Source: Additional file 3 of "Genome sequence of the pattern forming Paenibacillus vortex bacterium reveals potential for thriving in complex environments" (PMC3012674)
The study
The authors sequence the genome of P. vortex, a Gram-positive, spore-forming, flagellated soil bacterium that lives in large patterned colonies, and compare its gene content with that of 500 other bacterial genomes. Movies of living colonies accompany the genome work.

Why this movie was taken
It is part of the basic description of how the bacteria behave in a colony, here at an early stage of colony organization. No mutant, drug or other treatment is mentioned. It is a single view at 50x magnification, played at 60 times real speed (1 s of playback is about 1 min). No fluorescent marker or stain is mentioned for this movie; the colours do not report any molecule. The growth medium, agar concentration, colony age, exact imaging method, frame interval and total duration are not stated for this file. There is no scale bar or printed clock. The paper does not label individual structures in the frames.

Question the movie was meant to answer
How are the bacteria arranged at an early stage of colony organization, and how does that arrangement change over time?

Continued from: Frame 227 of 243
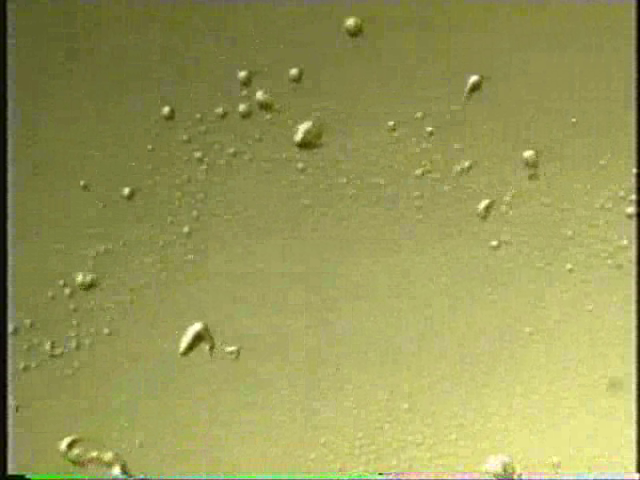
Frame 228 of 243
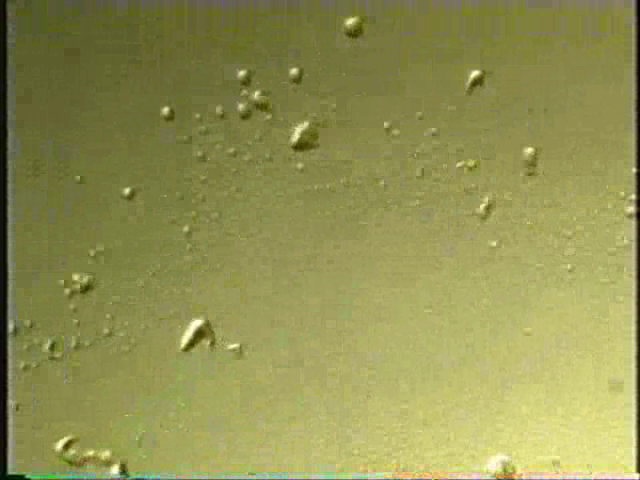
The motile groups barely change over this short step, and the clearest shift is local gathering on the outer flank. There, the recently compacted cluster edges toward the small mounds beside it and becomes lobed on that side. It now seems to touch at least one of them, probably as their fluid films meet, although blocky compression leaves true fusion uncertain. The small mounds themselves hardly move, so the larger group's own swimming probably closes the gap.

The hooked swarm and its clump advance together by a small amount with their spacing almost unchanged, which favours a link or a shared heading over pushing, but no strand is clear. The departing crest mound closes on its resting neighbour, and the far-flank head with its tail moves farther onto bare agar. The large oval body creeps on after its merger without breaking up. The disc beyond the crest stays still, so it has not regained net drive.

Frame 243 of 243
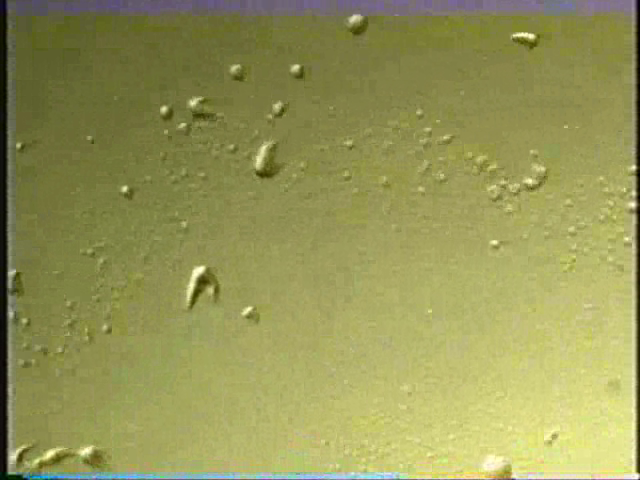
The bacteria end the movie still exchanging cells between temporary groups, with no lasting pattern settled. At the crest, the departing mound fuses with its resting neighbour, but the joined body soon stretches and divides. One part glides on with a smudged trail and the other moves the opposite way, probably because cells with different headings pulled apart.

On the far flank, two small groups crumble into an arc of little mounds, while the head-and-tail group nearby swims off onto bare agar as a compact bar. The outer-flank cluster packs together and glides outward to the edge of view; the mounds it touched are no longer separate, so it probably absorbed them.

The large oval group lengthens and turns off the crest inward. The hooked swarm opens into a horseshoe as it advances. Its clump rounds up but drops behind on a diverging heading, the gap widening by more than a third with no visible strand, so the two were at most loosely and briefly linked, and the clump swims on its own. The disc stays round and nearly still, a possible vortex whose rotation remains unresolved.

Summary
*Paenibacillus vortex* cells act here as packed groups, probably driven by aligned flagella within a shared fluid film. Real times cannot be given because the frame interval is unknown. At frame 1, the cells form a loose arching band of many mounds. By frame 5, some groups move while neighbours stay put, so one shared flow cannot drive the travellers. Through frames 28–84, groups merge, split and bend into crescents and commas, and several cross bare agar. Between frames 85 and 106 two groups pass without merging, and by frame 110 a curled swarm opens into a straight column. Large groups break up by frame 142, including the central aggregate, which drifts and shrinks. Loose cells gather again by frame 153. At frames 185–190, an oval group trails a beaded tail that it later loses. By frame 215, an arch beyond the crest has closed into a disc that stops travelling. Beneath all this, resting mounds creep outward throughout, by roughly two mound widths per 100 frames, at least ten times slower than the large hooked swarm. New mergers and splits continue to frame 243, while larger curved swarms enter from the inner side.

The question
The movie answers this partly. The arrangement is clear: separate mounds in a loose band (frame 1), alongside crescents, commas, hooks and columns that travel as units (frames 58, 110 and 190). Its change is also clear and has two speeds: groups join, shed cells, turn and split throughout, while the band of small mounds edges slowly outward, leaning apart on its two flanks. By frame 243 several large compact bodies stand among small mounds, but no lasting branch or stable pattern has formed. The movie does not show how cells are aligned inside a group, whether any group rotates, or whether growth, fluid or slow swimming moves the resting mounds. It also covers one field without a known colony age, so it cannot show how this stage becomes a mature colony.

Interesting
First, a travelling arch kept turning in one sense, curled into a ring, then a disc, and lost its net movement (frames 185–243). This could be how a vortex starts, or the cells could simply have lost a common heading. The curling and stop are clear; rotation of the disc is unproven. In the paper's 500x movie of a single vortex, a round mass of cells does turn steadily in one direction, and in other work such vortices rotate and move as units [PMC2268691]. Sparse fluorescent cells at higher magnification would show the cell paths here.

Second, contact has different outcomes: fusion, reversible fusion, or passing by (frames 58, 84 and 106). In other work vortices on hard agar attract, repel, merge and split, while extending swarms on soft agar veer away from other cell masses [PMC2268691]. Joining may depend on fluid films and relative heading. I am confident of the varied outcomes, but the cause is a guess. Scoring many encounters while varying agar wetness, with two differently labelled populations, would test it and reveal cell exchange.

Third, a group from the crest left its trail, rounded up and changed direction on bare agar without an obvious collision (frames 153–190). Its cells may reverse or realign collectively, though uneven agar could steer them. I am moderately sure of the turn. Tracking cells on uniform agar, and comparing flagellar or chemotaxis mutants, would separate these explanations.

